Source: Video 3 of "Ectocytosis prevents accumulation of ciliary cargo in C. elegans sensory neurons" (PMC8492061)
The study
The authors express fluorescently tagged proteins in chosen sensory neurons of hermaphrodite worms and film the ciliated endings in living animals, to ask whether, where and how these endings release extracellular vesicles, and what the vesicles carry.

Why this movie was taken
It is one of several live recordings of IL2 neurons, whose cilia reach the outside at the nose. The day 1 adult was immobilized with 10 mM tetramisole, which paralyses muscle but does not stop ATP-dependent processes. IL2 neurons express cytoplasmic mEGFP and TSP-7-wrmScarlet, a tagged tetraspanin membrane protein. Left: mEGFP, inverted grey. Middle: TSP-7-wrmScarlet, inverted grey. Right: merge, mEGFP green, TSP-7-wrmScarlet magenta, overlap white. The dashed line outlines the head; the nose is at the top. Labels mark the outside environment, cilia tip, cilia base and distal dendrite; an orange arrowhead marks a structure labelled ectosome (a vesicle formed from the plasma membrane). Single confocal plane; stated acquisition interval 0.94 s; printed clock 0 to 196 s. Scale bar 5 µm.

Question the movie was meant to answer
What happens over time at the ciliated endings of IL2 neurons, and where is each marker found?

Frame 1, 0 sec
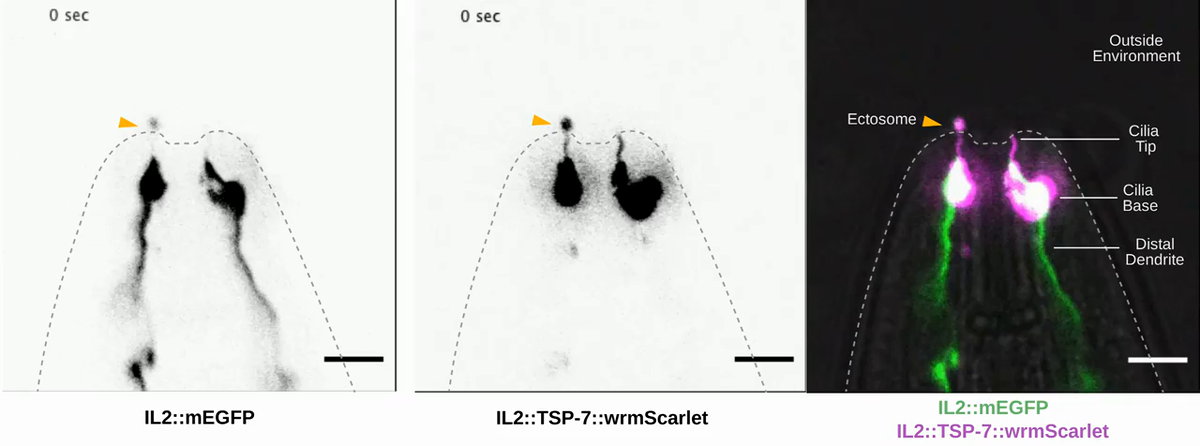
The IL2 neurons are sensory cells that each send a dendrite to the nose, ending in a cilium whose tip is exposed through a cuticle pore and wrapped by glial support cells [PMC3965213]. In other work, vesicles shed from cilium tips leave the animal, whereas those shed at the ciliary base can be taken up by surrounding glia [PMC12633741]. The two markers ask different questions here: mEGFP reports where cytoplasm goes, while the tetraspanin TSP-7 reports membrane. Because tetramisole stops muscle but spares ATP-dependent processes, trafficking and membrane budding can continue.

Two endings are in view, and their membrane is already strongly polarized. TSP-7 fills the swollen ciliary bases and continues along the thin cilia, yet is nearly absent from the dendrites, which mEGFP fills. One cilium carries a TSP-7-rich bulb, about 1 µm across, just beyond the nose outline; its mEGFP suggests that it encloses some cytoplasm. A thin TSP-7-positive cilium leads up to it, so this ectosome is probably still attached or only just separating, which one plane cannot settle. The neighbouring cilium reaches the nose without a bulb. Its base is larger and lies off to one side, but mEGFP fills it and the dendrite enters it, so this lobe is the neuron's own ciliary base rather than material already handed to glia.

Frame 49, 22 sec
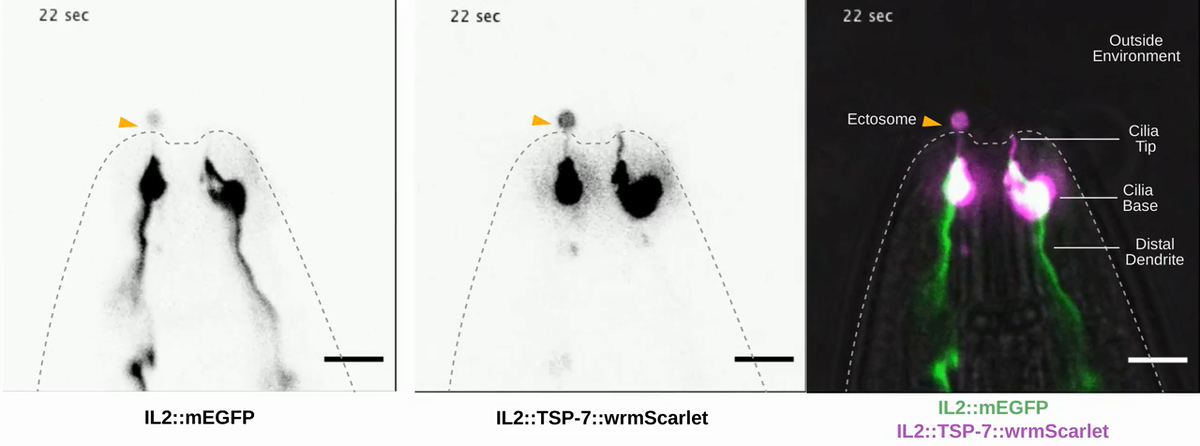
The ectosome at the IL2 cilium tip is growing while still, most likely, connected to the cilium. It widens steadily from about 1 to 1.5 µm in 22 s, and as a sphere that would mean roughly twice the membrane and three times the volume. A lipid bilayer can stretch only a few percent, so membrane must be added, probably by flow from the cilium, or unfolded from a reserve within the bulb. This favours the attached reading over separation.

TSP-7 in the bulb goes from a dense spot to a paler disc with a hint of a rim, but its total rises by about 40%, so the bulb is gaining the tetraspanin while spreading it over a larger surface. The cilium beneath loses roughly half of its TSP-7 or more, while its neighbour keeps most of its signal, so TSP-7 is probably drawn out of the cilium into the bulb. mEGFP behaves differently: its brightness in the bulb falls by nearly half with no gain in total, while the dendrites hold steady. The early swelling therefore probably takes in fluid, or cytoplasm poor in mEGFP, faster than mEGFP can follow, although a change of focus could contribute. The bases keep strong TSP-7, with bright areas that shrink slightly.

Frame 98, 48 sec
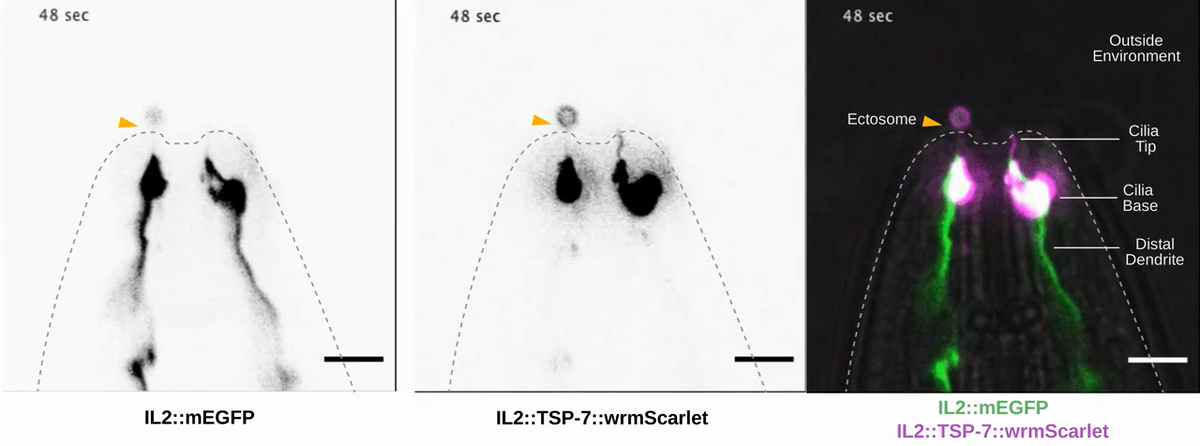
The ectosome keeps swelling and now reads as a membrane-bounded sphere. It widens from about 1.5 to 1.8 µm in 26 s, roughly 50% more surface if spherical; the gain in width is smaller than before, but the volume rises at a similar rate. TSP-7 resolves into a ring around a paler centre by about 30 s, so the tetraspanin sits mainly in the limiting membrane. This argues against a bulb packed with TSP-7-bearing vesicles or folds, although a folded reserve could have been used up earlier. mEGFP remains a diffuse disc without a clear rim. It no longer dims, and its total begins to rise as the bulb enlarges, so cytoplasm now probably enters along with the membrane.

The bulb's near edge stays at the same spot beyond the pore, so it is probably still tethered, although sticking to the cuticle would also hold it there. TSP-7 in the cilium beneath is now barely detectable, which could mean a membrane neck too thin or too poor in TSP-7 to see. The neighbouring cilium has faded too, so bleaching contributes. The bulb's total TSP-7 stays about level against that bleaching, which fits continued slow delivery. Both bases keep strong TSP-7, but their bright areas are shrinking; mEGFP in them does not shrink, so this is TSP-7 bleaching or loss rather than collapse of the bases.

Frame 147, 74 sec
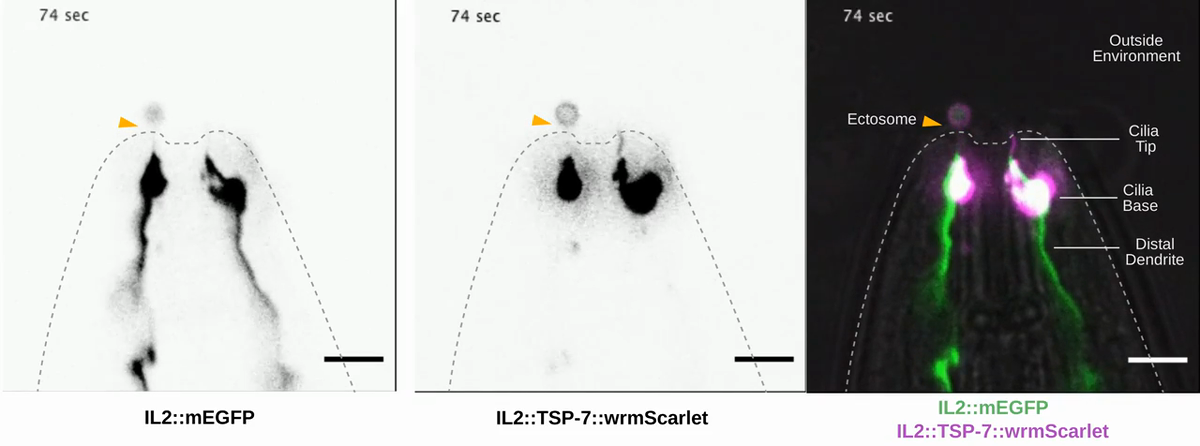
The ectosome is still enlarging, and it widens from about 1.8 to 2.0-2.1 µm in 26 s. For a sphere that is roughly a quarter more surface, beyond what bilayer stretch allows, so the IL2 ending is probably still feeding it membrane. If volume enters at a constant rate, diameter gains shrink with time, and these widths fit such a near-steady inflow. mEGFP keeps its brightness while the disc widens, so its total in this plane rises by about a fifth. The inflow is thus mEGFP-bearing cytoplasm, not just water, and it needs an open connection to the neuron.

The TSP-7 ring thins and pales as it expands. The neighbouring cilium fades almost as much, so bleaching can account for most of this, with some dilution over the larger surface. The bulb's near edge barely moves while its far side advances outward, consistent with growth from an anchored point. The connecting neck is not resolved in TSP-7, so tethering is still inferred.

The neighbouring cilium keeps its thin TSP-7 trace without forming a bulb, so outgrowth is local to one ending. The TSP-7-bright areas of both bases shrink a little further, while mEGFP in them holds.

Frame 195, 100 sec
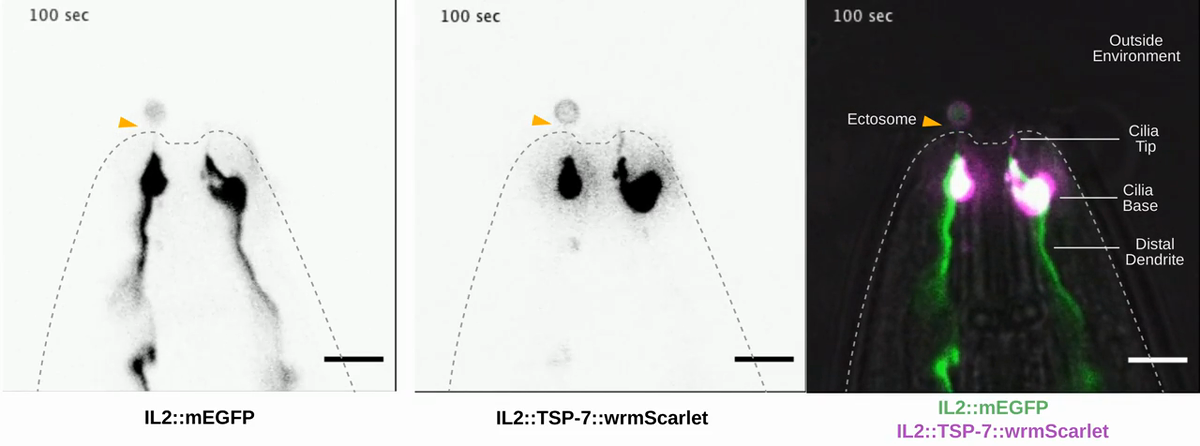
The ectosome is still filling, though its width now gains little: from 2.0-2.1 to about 2.2 µm. That is what a steady inflow predicts for a sphere this large, so it need not mean that supply is failing. mEGFP gives the clearer sign. Its disc widens at constant brightness, and its total in this plane rises by about a fifth, while mEGFP in the dendrites stays level. The IL2 neuron is therefore most likely still delivering cytoplasm, through a connection that remains open.

TSP-7 still outlines a pale, grainy ring, and mEGFP still fills the bulb. The limiting membrane therefore appears intact, since rupture would probably let soluble mEGFP escape quickly.

The bulb neither drifts away nor collapses back into the cilium. Its centre sits 0.1-0.2 µm farther out, which its growth and a slow forward creep of the whole head explain, so there is no sign of release. The neighbouring cilium still reaches the nose without budding. The TSP-7-bright areas of both bases are smaller again, by about 5-8%, but since mEGFP in them does not shrink, bleaching is the simplest cause.

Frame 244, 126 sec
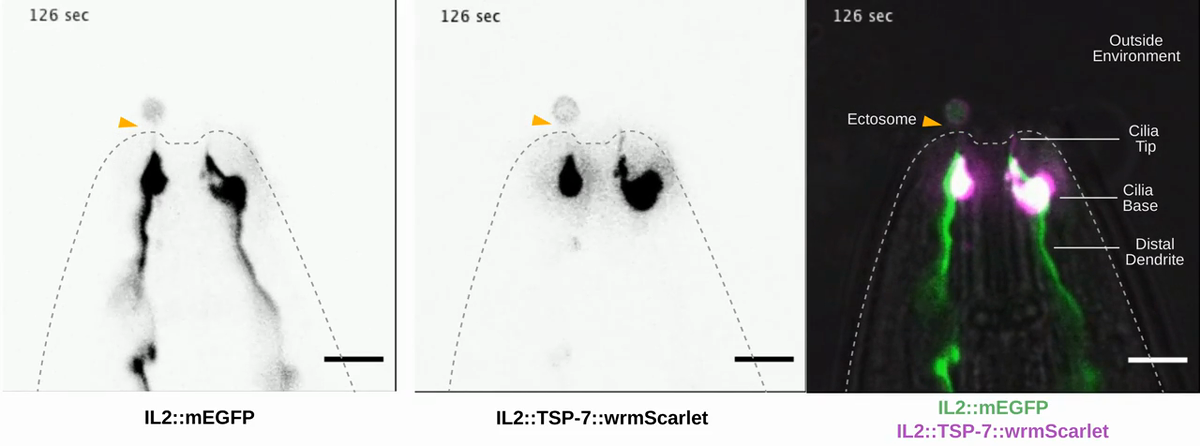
The ectosome goes on filling slowly. Its TSP-7 outline reaches about 2.4-2.5 µm and its mEGFP disc widens from about 1.7 to 1.85 µm; the rim is now so faint that its width is uncertain by 0.1-0.2 µm. mEGFP in this plane rises by roughly another 15% without dimming, so cytoplasm is probably still entering, and a plateau is the less likely reading. The bulb stays round and in place beyond the pore, neither drifting off nor shrinking back, so release is not shown and a tether is still inferred.

TSP-7 still marks the bulb's edge, but the rim is paler and patchier. With so little new surface, dilution cannot be the main cause, so bleaching probably dominates.

A small TSP-7 spot beside the dendrite, about 4 µm behind the ciliary base, stays put, with only faint mEGFP. That argues against a carrier moving along the dendrite. It could be an ectosome shed from the base and taken up by glia, as basal vesicles are in other work [PMC12633741], though no glial marker tests this. A fainter TSP-7 spot sits beside the other dendrite. The neighbouring cilium has not budded, and both bases keep strong TSP-7 over slightly smaller areas.

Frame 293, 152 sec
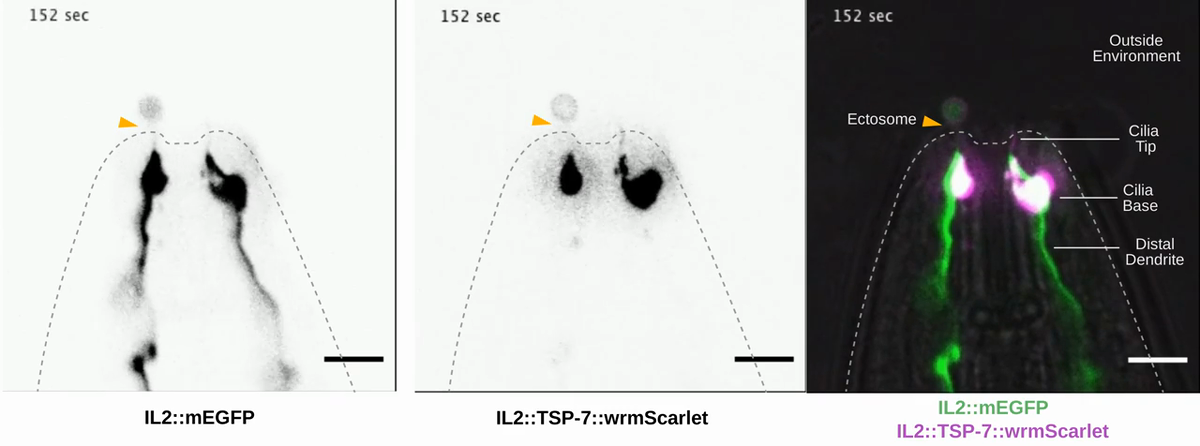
The ectosome makes its last gains in size and begins to shift on its anchor. Between about 126 and 131 s its centre moves sideways by 0.2-0.25 µm, in both markers, while the ciliary base below does not follow. It then stays near the new position, so the attachment may be bending or partly loosening. Growth continues slowly, with the mEGFP disc widening from about 1.85 to 1.9 µm and the TSP-7 outline reaching roughly 2.6-2.7 µm. mEGFP in this plane rises by only 5-10%, so filling is probably slowing. Supply could be running out, membrane tension could be resisting it, or the neck could be narrowing; none of these can be seen directly.

Averaged over several seconds, a faint mEGFP trace runs from the cilium through the nose outline to the bulb's near edge, with no dark gap. This fits a thin cytoplasmic neck, although blur could bridge a short break. The TSP-7 ring is faint and patchy, mEGFP still fills the interior, and the bulb neither leaves nor retracts.

The neighbouring cilium keeps its thin TSP-7 trace without budding. Both bases remain TSP-7-rich over shrinking bright areas, and the small TSP-7 spot beside the dendrite stays in place, slightly paler, with no sign of transport.

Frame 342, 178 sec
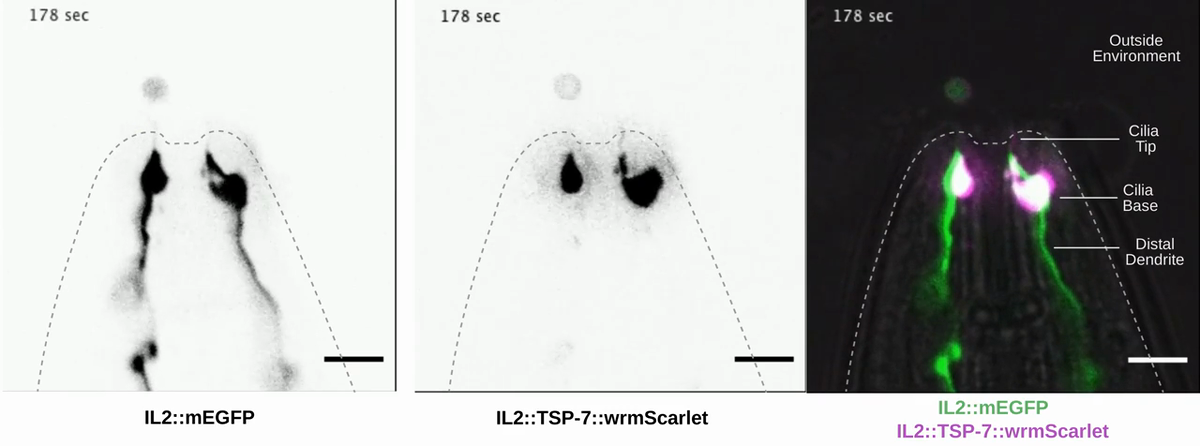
The ectosome has come off its anchor at the IL2 cilium and has probably been severed. It holds its place until about 162 s, then jumps outward by about 0.4 µm within one image interval and reaches roughly 1.7 µm farther out by 178 s. From then on it jitters by 0.2-0.25 µm between images, about ten times more than while it grew. The ciliary base barely moves, so the head is not carrying it. Averaged over several seconds after 170 s, a short mEGFP-filled stub of the cilium stays just outside the nose, and more than 1 µm between stub and bulb shows no signal in either marker. This supports a cut neck, though a thread too thin to detect could remain. The jitter is also smaller than expected for a free 2 µm sphere in water, about 0.9 µm per axis over the same interval, so a long tether, a viscous film or a nearby surface may still restrain it.

The bulb keeps its width, its faint TSP-7 rim and its mEGFP, whose total stops rising at about the time it moves. If the neck was cut, the membrane resealed without obvious loss of cytoplasm, and delivery ended with the connection.

The neighbouring cilium and both TSP-7-rich bases show no sudden change, so the detachment is local.

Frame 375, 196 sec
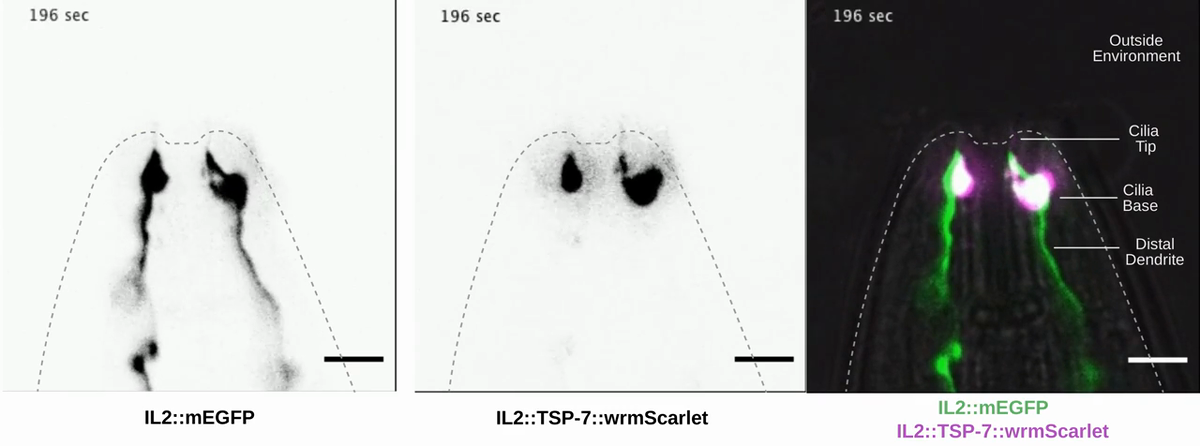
The ectosome has gone from beyond the IL2 cilium, most likely because nothing held it any longer and it left the confocal plane. It hovers until 194 s, only about 0.7 µm farther out than at 178 s and at unchanged size and mEGFP brightness. In the next image, at 196 s, both markers are absent, and no bulb appears elsewhere outside the head. Leaving the plane within one interval of about 2 s needs a shift of well over 1 µm, far more than its earlier jitter, so a last tether may have given way or flow swept it off. In another recording of IL2 in the same study, two ectosomes also vanish between successive images, and its legend calls these scissions.

Rupture is the main alternative, as it would disperse mEGFP at once, but TSP-7-bearing membrane should leave fragments, and none is seen in this plane. Retraction within about 2 s seems unlikely, since no bulb is seen moving back toward the pore. The absence rests on a single final image.

The parent base, dendrite and neighbouring cilium persist, with mEGFP unchanged, so the neuron apparently lost this cytoplasm-containing, TSP-7-bounded bulb without visible collapse of its ending. The TSP-7-bright areas of the bases have shrunk by 40-50% since the start, but gradually and in both, so bleaching fits better than loss with the bulb.

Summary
IL2 neurons hold the tetraspanin TSP-7 in their ciliary bases and cilia, while mEGFP fills dendrites and bases. At 0 s a TSP-7-rich bulb, about 1 µm wide, already sits at the tip of one cilium, so its initiation was missed. It swells in place to about 1.8 µm by 48 s, 2.2 µm by 100 s and roughly 2.6-2.7 µm by 152 s, with a volume gain that stays near steady for most of this time. As a sphere, that is about seven times the surface and close to twenty times the volume, so the neuron probably supplied membrane and cytoplasm. TSP-7 in the bulb rises for about 25 s while the cilium below loses it, then shows as a paling ring. mEGFP in the bulb first dims, then roughly doubles in total between about 40 and 157 s, and stops rising. The bulb shifts slightly at 126-131 s, jumps outward at 162-164 s, jitters freely beyond the nose until 194 s and is absent at 196 s, most likely released out of the plane. The neighbouring cilium never buds. The TSP-7-bright areas of both bases shrink gradually by 40-50% while mEGFP in them holds, so bleaching is likely, though loss of membrane protein is possible.

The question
The movie answers this in large part. It clearly shows one ectosome enlarging at an IL2 ciliary tip (0, 48 and 100 s), filling with cytoplasm (74-152 s), losing its anchor (162-178 s) and disappearing (196 s). The onset of jitter, the end of mEGFP gain and the signal-free gap above a remaining cilium stub make shedding the best reading. Scission itself and a vesicle drifting away are not seen, a very thin tether may persist to 194 s, and rupture is not fully excluded. Marker location is clearer: TSP-7 concentrates in ciliary bases, thin cilia and the ectosome's rim (48 and 100 s), with little in dendrites. mEGFP fills dendrites and bases, and the ectosome's interior more faintly. A single event cannot give frequency, and the single plane leaves the neck unresolved.

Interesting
1. The bulb seems to inflate in two phases. In the first 25-30 s it grows while its mEGFP dims, as if fluid outran cytoplasm; afterwards mEGFP keeps pace until the bulb comes loose. A 2.2 µm sphere has about 15 µm² of membrane, whereas an IL2 cilium about 2.8 µm long [PMC3965213] and perhaps 0.2 µm wide has only about 2 µm², so the base or dendrite probably supplies most of it. Growth is certain; the mechanism is a guess. Photobleaching mEGFP in the bulb at different stages would show when the connection closes, and changing external osmolarity would test swelling.

2. TSP-7 leaves the budding cilium early (0-48 s) as the bulb gains it, and the bulb's rim later pales. Transfer into the bulb is fairly well supported; the later paling is mostly what the neighbouring cilium also shows, so bleaching probably dominates and membrane poorer in TSP-7 need not be invoked. A second membrane marker, such as a lipid-anchored or PH-domain reporter, filmed in several planes at unsaturated exposure, would separate these.

3. Small, stationary TSP-7 spots lie beside both dendrites, the clearer one about 4 µm behind a ciliary base and with faint mEGFP early on. These could be vesicles shed from the base and taken up by glia. Confidence is low; a glial marker and glial ablation or blocked engulfment would test it.

